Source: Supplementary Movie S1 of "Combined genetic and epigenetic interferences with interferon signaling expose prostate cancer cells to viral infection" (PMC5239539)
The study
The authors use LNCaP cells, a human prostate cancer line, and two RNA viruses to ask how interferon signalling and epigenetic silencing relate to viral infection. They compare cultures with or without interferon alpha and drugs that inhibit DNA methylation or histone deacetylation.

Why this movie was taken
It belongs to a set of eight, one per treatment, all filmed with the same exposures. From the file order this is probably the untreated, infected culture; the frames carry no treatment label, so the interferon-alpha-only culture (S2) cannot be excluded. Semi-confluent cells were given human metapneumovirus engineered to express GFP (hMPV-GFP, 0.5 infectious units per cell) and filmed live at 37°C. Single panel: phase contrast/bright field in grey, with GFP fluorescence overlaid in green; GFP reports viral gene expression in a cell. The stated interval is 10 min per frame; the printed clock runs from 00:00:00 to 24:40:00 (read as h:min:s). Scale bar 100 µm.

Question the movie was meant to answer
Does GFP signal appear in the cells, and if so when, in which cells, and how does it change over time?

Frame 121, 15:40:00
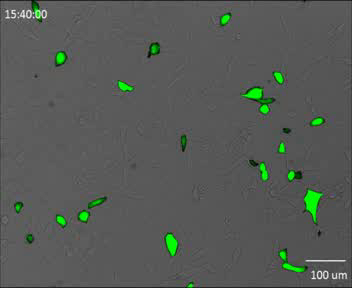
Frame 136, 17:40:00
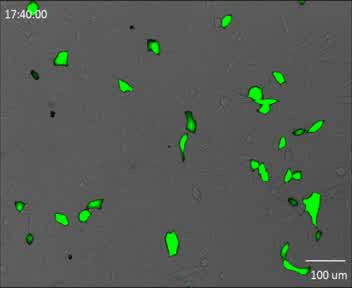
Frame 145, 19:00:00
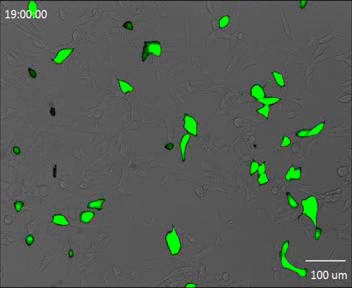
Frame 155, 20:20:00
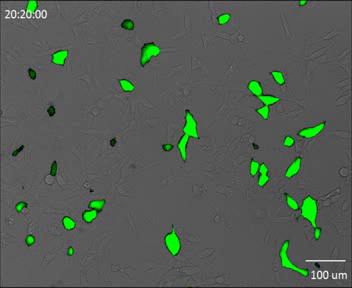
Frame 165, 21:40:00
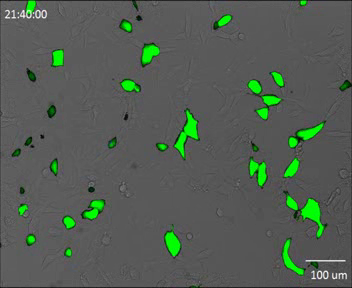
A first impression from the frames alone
Two unequally GFP-positive cells become one spindle outline and then change shape as a unit: candidate cell-cell fusion. At 14:40-15:40 a strong expresser has a much dimmer squarish partner pressed against it. By 17:40 they form an hourglass of similar brightness. By 19:00 the waist is filling, and by 20:20 there is one smooth spindle. That outline then shortens and lengthens as a single body until 24:40, with no border reappearing. Two cells that merely touch would be expected to keep a waist or part again, as other pairs in this movie do. hMPV F protein can in principle fuse membranes, and a fused cell would share GFP, so the partner's brightening could be mixing rather than its own expression. Saturated overlay or one cell lying over the other could give the same view, and gradual independent expression in the partner fits too.

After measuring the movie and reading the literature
Two glowing cells blur together; fusion cannot be judged
One pair of neighbouring virus-infected cells blurs into a single smooth green shape for about two hours and later looks two-lobed again, but the green is drawn at its maximum and hides any border, so touching or overlapping cells are the likelier reading and fusion is neither shown nor ruled out.

Could a pair of LNCaP cells infected with GFP-tagged metapneumovirus have fused? The decisive tests, a membrane or nuclear label and unsaturated GFP, cannot be run on this movie: green is clipped and painted opaquely over the phase image.

What is seen, in one pair. A dim cell appears beside a bright one at 14:20-14:40, brightens to match it at 17:40, and the hourglass fills into a smooth outline, notch about 1 pixel from about 20:00 to 22:00. Contrary to the first reader, a cleft returns: 4.5 pixels deep at frame 177, close to the hourglass value, and the last frames are two-lobed. The pair never fully parts.

Evidence for two separate cells. Most of the partner's brightening came before the lobes matched, over nearly three hours beside a darker valley, and its overall pace was ordinary (about 12 file frames; median of 30 other tracks 11). A shared outline is a poor sign of fusion here: 12 of 23 other mergers counted in three movies later showed two or more pieces. In the RG108 movie one pair shared a smooth outline for hours and then separated completely, though those two may be daughters of a division.

Evidence the other way. Eleven of 23 mergers did not part while followed. In this movie none of 8 other mergers kept so compact an outline for hours, and three compact mergers in RG108 stayed merged to the end. The partner's last step, after a plateau, is fast: only 2 of 39 other tracks rise as much over two frames. It coincides with a 20-minute clock jump, smaller jumps in other cells, and contraction of the partner, so it is not diagnostic, but a pore opening would look similar.

Apposition or overlap under a saturated overlay is preferred (about 75%, inferred); fusion stays at about 20%. The mechanism is untested, and no claim is made beyond this pair.

The source paper reports GFP onset and accumulation, and its one figure of this experiment, Figure 6, gives field totals and stills; no mention of syncytia was found. The nearest opened paper, PMC4372586, shows strain-dependent syncytia with GFP-tagged metapneumovirus in monkey kidney cells. If fusion were proved, only the host cell and timing would be new. The missing border is mainly a display effect, and the finding is of low interest until unsaturated data are available.

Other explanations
1. F-driven cell-cell fusion between about 17:20 and 20:20 (about 20%). For: plateau then step in the partner, unusually compact outline for the movie (0 of 8 others comparable), no full parting, trypsin in the infection medium. Against: most of the rise came before, the waist stayed darker for at least 40 min after the step, and the cleft returned. A fused cell can itself become two-lobed, so the cleft is not decisive. 
2. A bridge or slow mixing from 14:40 (about 3%). Against: marked inequality for nearly 3 h. 
3. Two daughters of one division (about 1%). Against: the partner switches on beside a cell that was already bright. 
4. Frame splice, drift or tracking error (about 1%). Duplicates and 20-min jumps exist, but the shapes change consistently across them.

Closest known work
PMC4372586 (opened): nearest. GFP-expressing hMPV with trypsin in LLC-MK2 cells; F protein determines syncytia (15.9 versus 1.2 nuclei per GFP cell at day 3 for two strains). Same: GFP hMPV and cell fusion. Differs: monkey kidney cells, nuclei counted, days 2-4. All that would be left as new is the host cell (LNCaP) and a timing within 25 h, and neither is established here. 
PMC5040343 (opened): hMPV direct cell-to-cell spread by actin-based extensions in BEAS-2B, with a two-colour co-culture. Differs: no merging outlines. 
PMC4620442 (abstract only): trypsin and low-pH fusion is strain dependent for hMPV. 
PMC10653870 (abstract only): inclusion-body transfer between cells. 
No LNCaP hMPV fusion time-lapse turned up in the searches.

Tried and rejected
Residual border in green values: both lobes clip at 255, so its absence means nothing. Erosion splitting did not split even the visible cleft at frame 177, so it failed its own positive case and notch depth was used. Conserved total GFP: impossible with a clipped bright cell. An earlier draft compared the partner's step with rises over 3 frames; the matched 2-frame comparison is less favourable (2 of 39) and replaces it. Unequal brightness inside one outline in two RG108 objects was seen only by eye and one may be a single cell, so it is not counted as evidence. The merger count uses unsmoothed pixels, movie-specific thresholds and size and persistence cuts that miss dim partners (including this pair), so it is a rough comparison. The scale bar is about twice as long here as in the movies opened, so sizes are in pixels.

